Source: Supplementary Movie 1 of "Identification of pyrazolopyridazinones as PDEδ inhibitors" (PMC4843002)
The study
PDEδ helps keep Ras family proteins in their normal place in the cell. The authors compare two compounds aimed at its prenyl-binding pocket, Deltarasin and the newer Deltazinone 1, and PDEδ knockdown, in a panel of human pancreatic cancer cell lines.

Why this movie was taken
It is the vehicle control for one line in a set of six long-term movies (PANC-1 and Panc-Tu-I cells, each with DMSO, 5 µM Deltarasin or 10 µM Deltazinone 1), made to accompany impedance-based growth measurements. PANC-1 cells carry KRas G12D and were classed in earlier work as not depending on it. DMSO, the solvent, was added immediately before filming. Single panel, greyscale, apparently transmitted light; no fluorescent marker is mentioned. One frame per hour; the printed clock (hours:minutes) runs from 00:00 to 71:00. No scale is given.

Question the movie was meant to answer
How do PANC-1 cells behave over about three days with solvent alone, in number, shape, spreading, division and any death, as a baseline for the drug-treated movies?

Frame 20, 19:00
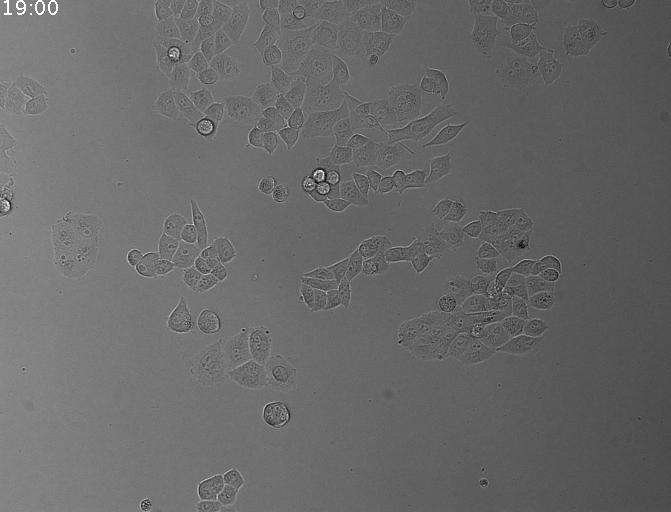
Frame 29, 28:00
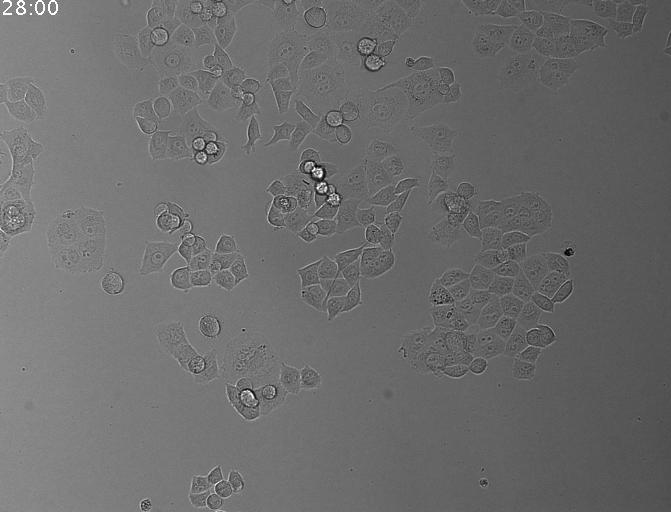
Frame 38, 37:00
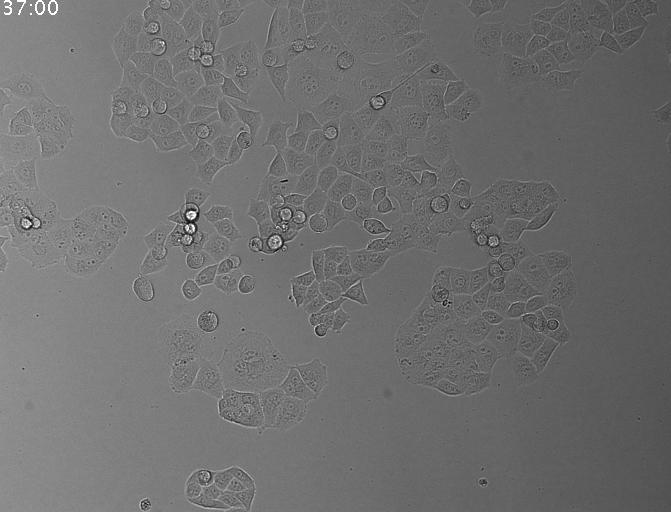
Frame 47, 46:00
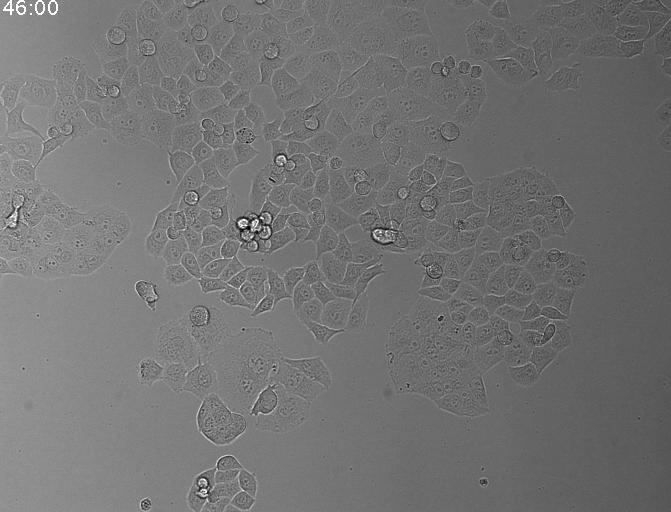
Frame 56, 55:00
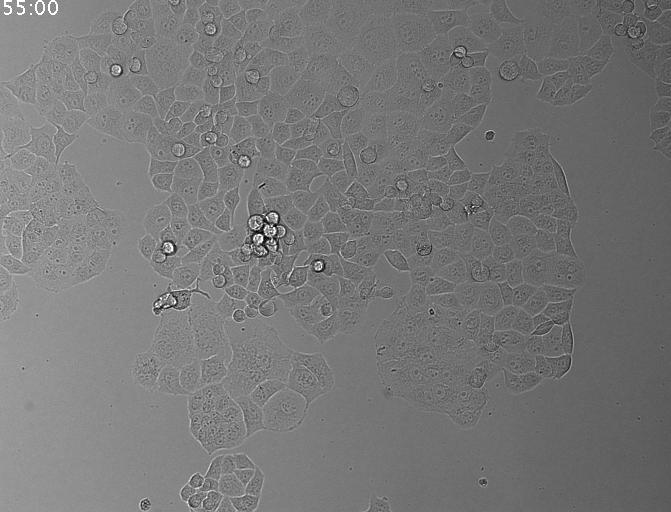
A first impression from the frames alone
One cell stays round for about 35 h, flattens, then rounds again with its processes left in place. Seen: a broad flat cell at 12:00 is a sphere from about 13:00 and keeps a smooth outline until about 48:00. It flattens by 49:00, bears branched processes by 54:00, and is round again from 58:00 to the end. Neighbouring flat cells round and become pairs within an hour or two. Known: ordinary mitosis lasts about an hour or a few hours. Inference: mitotic arrest with slippage, sustained cortical contractility, or repeated adhesion loss without death. In solvent this is unexpected, and in impedance records such a cell would look like a lost one.

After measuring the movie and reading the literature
Solvent-treated cancer cell stays round for 35 hours
In a pancreatic cancer culture given only solvent, one cell balled up for about 35 hours without dividing, spread out again for about four hours, then shrank back to a smaller, darker ball, while three neighbours that rounded divided within one to two hours.

What decides the mechanism could not be tested: there is no DNA or cyclin B marker, frames are an hour apart, and no metaphase plate was found in any of the target's 36 round frames. What follows is a sound observation with an unproven cause.

One PANC-1 cell in the solvent control is spread with a visible nucleus until 12:00 and a ball in 36 of 36 hourly frames from 13:00 to 48:00. Circle fits and an independent detector follow one cell in one place, so successive occupants are excluded. Three of three neighbours followed became pairs within one to two hours of rounding. The outline was not smooth throughout: blebs and growing granularity appear from 22:00.

The cell respread from 49:00 to 52:00 with a thin lamella, and by 53:00 had contracted, leaving a branched process. The ball that follows from about 58:00 is smaller (radius 9 against 11 pixels) and darker. Its interior changes less in the last three hours, but more than in 34 of 36 steps of dead remnants. Decline is likely; death is unproven.

Long rounding without division recurs in 6 hand-picked cells across 3 of 3 PANC-1 movies: two here, two with Deltazinone 1, two with Deltarasin. Five of six ended by breaking up; the target alone clearly respread. One of six shows a line like a metaphase plate, and one shows nucleus-like structure just after rounding, which points the other way. Automatic counting failed in crowded areas, so there is no frequency and no drug comparison. With no untreated movie, solvent, light and handling remain possible causes.

I put spontaneous mitotic arrest, slippage and decline at about 50%, and rounding of a stressed non-mitotic cell at about 35%. The nearest paper opened, PMC3006339, reports mean arrests of 12-30 h before slippage in kinesin-5-inhibited cells with death blocked. Unperturbed mitosis takes about half an hour. What is left as new is one such-looking event in solvent-treated PANC-1.

The source paper does not report it. Figure 3, which shows this experiment, plots population impedance, and the text uses the movies only to say that PANC-1 cells survive; the supplement was searched by keyword. Searches found no PANC-1 case of this kind. This is a new case of a known kind, of modest interest. A histone reporter with cyclin B, imaged every five minutes, would settle it.

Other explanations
(1) A stressed or loosened interphase cell rounded by cortical contractility or adhesion loss: about 35%. For: blebs and granularity from frame 23, no plate in the target, the second cell's irregular blebbing, nucleus-like structure in the Movie 3 cell at frames 23-24. Against: clean abrupt rounding with loss of the nuclear outline; the cell stayed nearly in place.
(2) Slow dying throughout, respreading being collapse: about 12%. For: smaller, darker, less changing second ball; the other 5 of 6 long-round cells ended by breaking up. Against: interior changing hour to hour for 35 h; a real lamella and processes at frames 50-54.
(3) Several cells in turn, or repeated frames: under 3%; every hourly frame shows one ball with no arrival or departure.
Cause (solvent, light, handling, inherent instability): cannot tell. Seen with DMSO and both drugs; there is no untreated movie.

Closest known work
Nearest: PMC3006339 (opened): phase-contrast timing of arrest and slippage in single cells; mean arrest 12.4-30.4 h in four lines. Same: long rounding, then exit without division. Differs: kinesin-5 inhibitor with caspases blocked, other lines. Left as new: one such-looking event in PANC-1 in solvent, without a mitotic marker.
PMC7893169 (opened): NCI-H460, 72 h; control mitosis 31 min, longer with paclitaxel or p31comet loss, then death in or after mitosis; one arrested cell blebs after 5 h. Induced and much shorter.
PMC6838936 (opened): brightfield fate scoring; normal mitosis 20-40 min; rounding and loss of nucleoli as criteria.
PMC7900194, PMC10824666, PMC13325660 (abstracts only): mitotic delay after KIF18A loss or inhibition; spontaneous multipolar mitosis. Related, not a 35 h arrest.
No PANC-1 report was found in the searches.

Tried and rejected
Automatic counting of long-round cells: it found the target, but most other long tracks were chained from nuclei, floating clumps or crowded sheet cells. Its raw counts, higher in the drug movies (tracks of 25 h or more: 5 main, 117 Movie 5, 48 Movie 3), follow crowding and were discarded, so no rate or drug comparison is given. An earlier script returned no output. Template tracking drifted off centre and was replaced by circle fits. A search for a metaphase plate in the target found none. Proof of death by frozen texture failed: the last values are below 34 of 36 dead-control steps. The bright cell cluster in mid-field was not analysed.

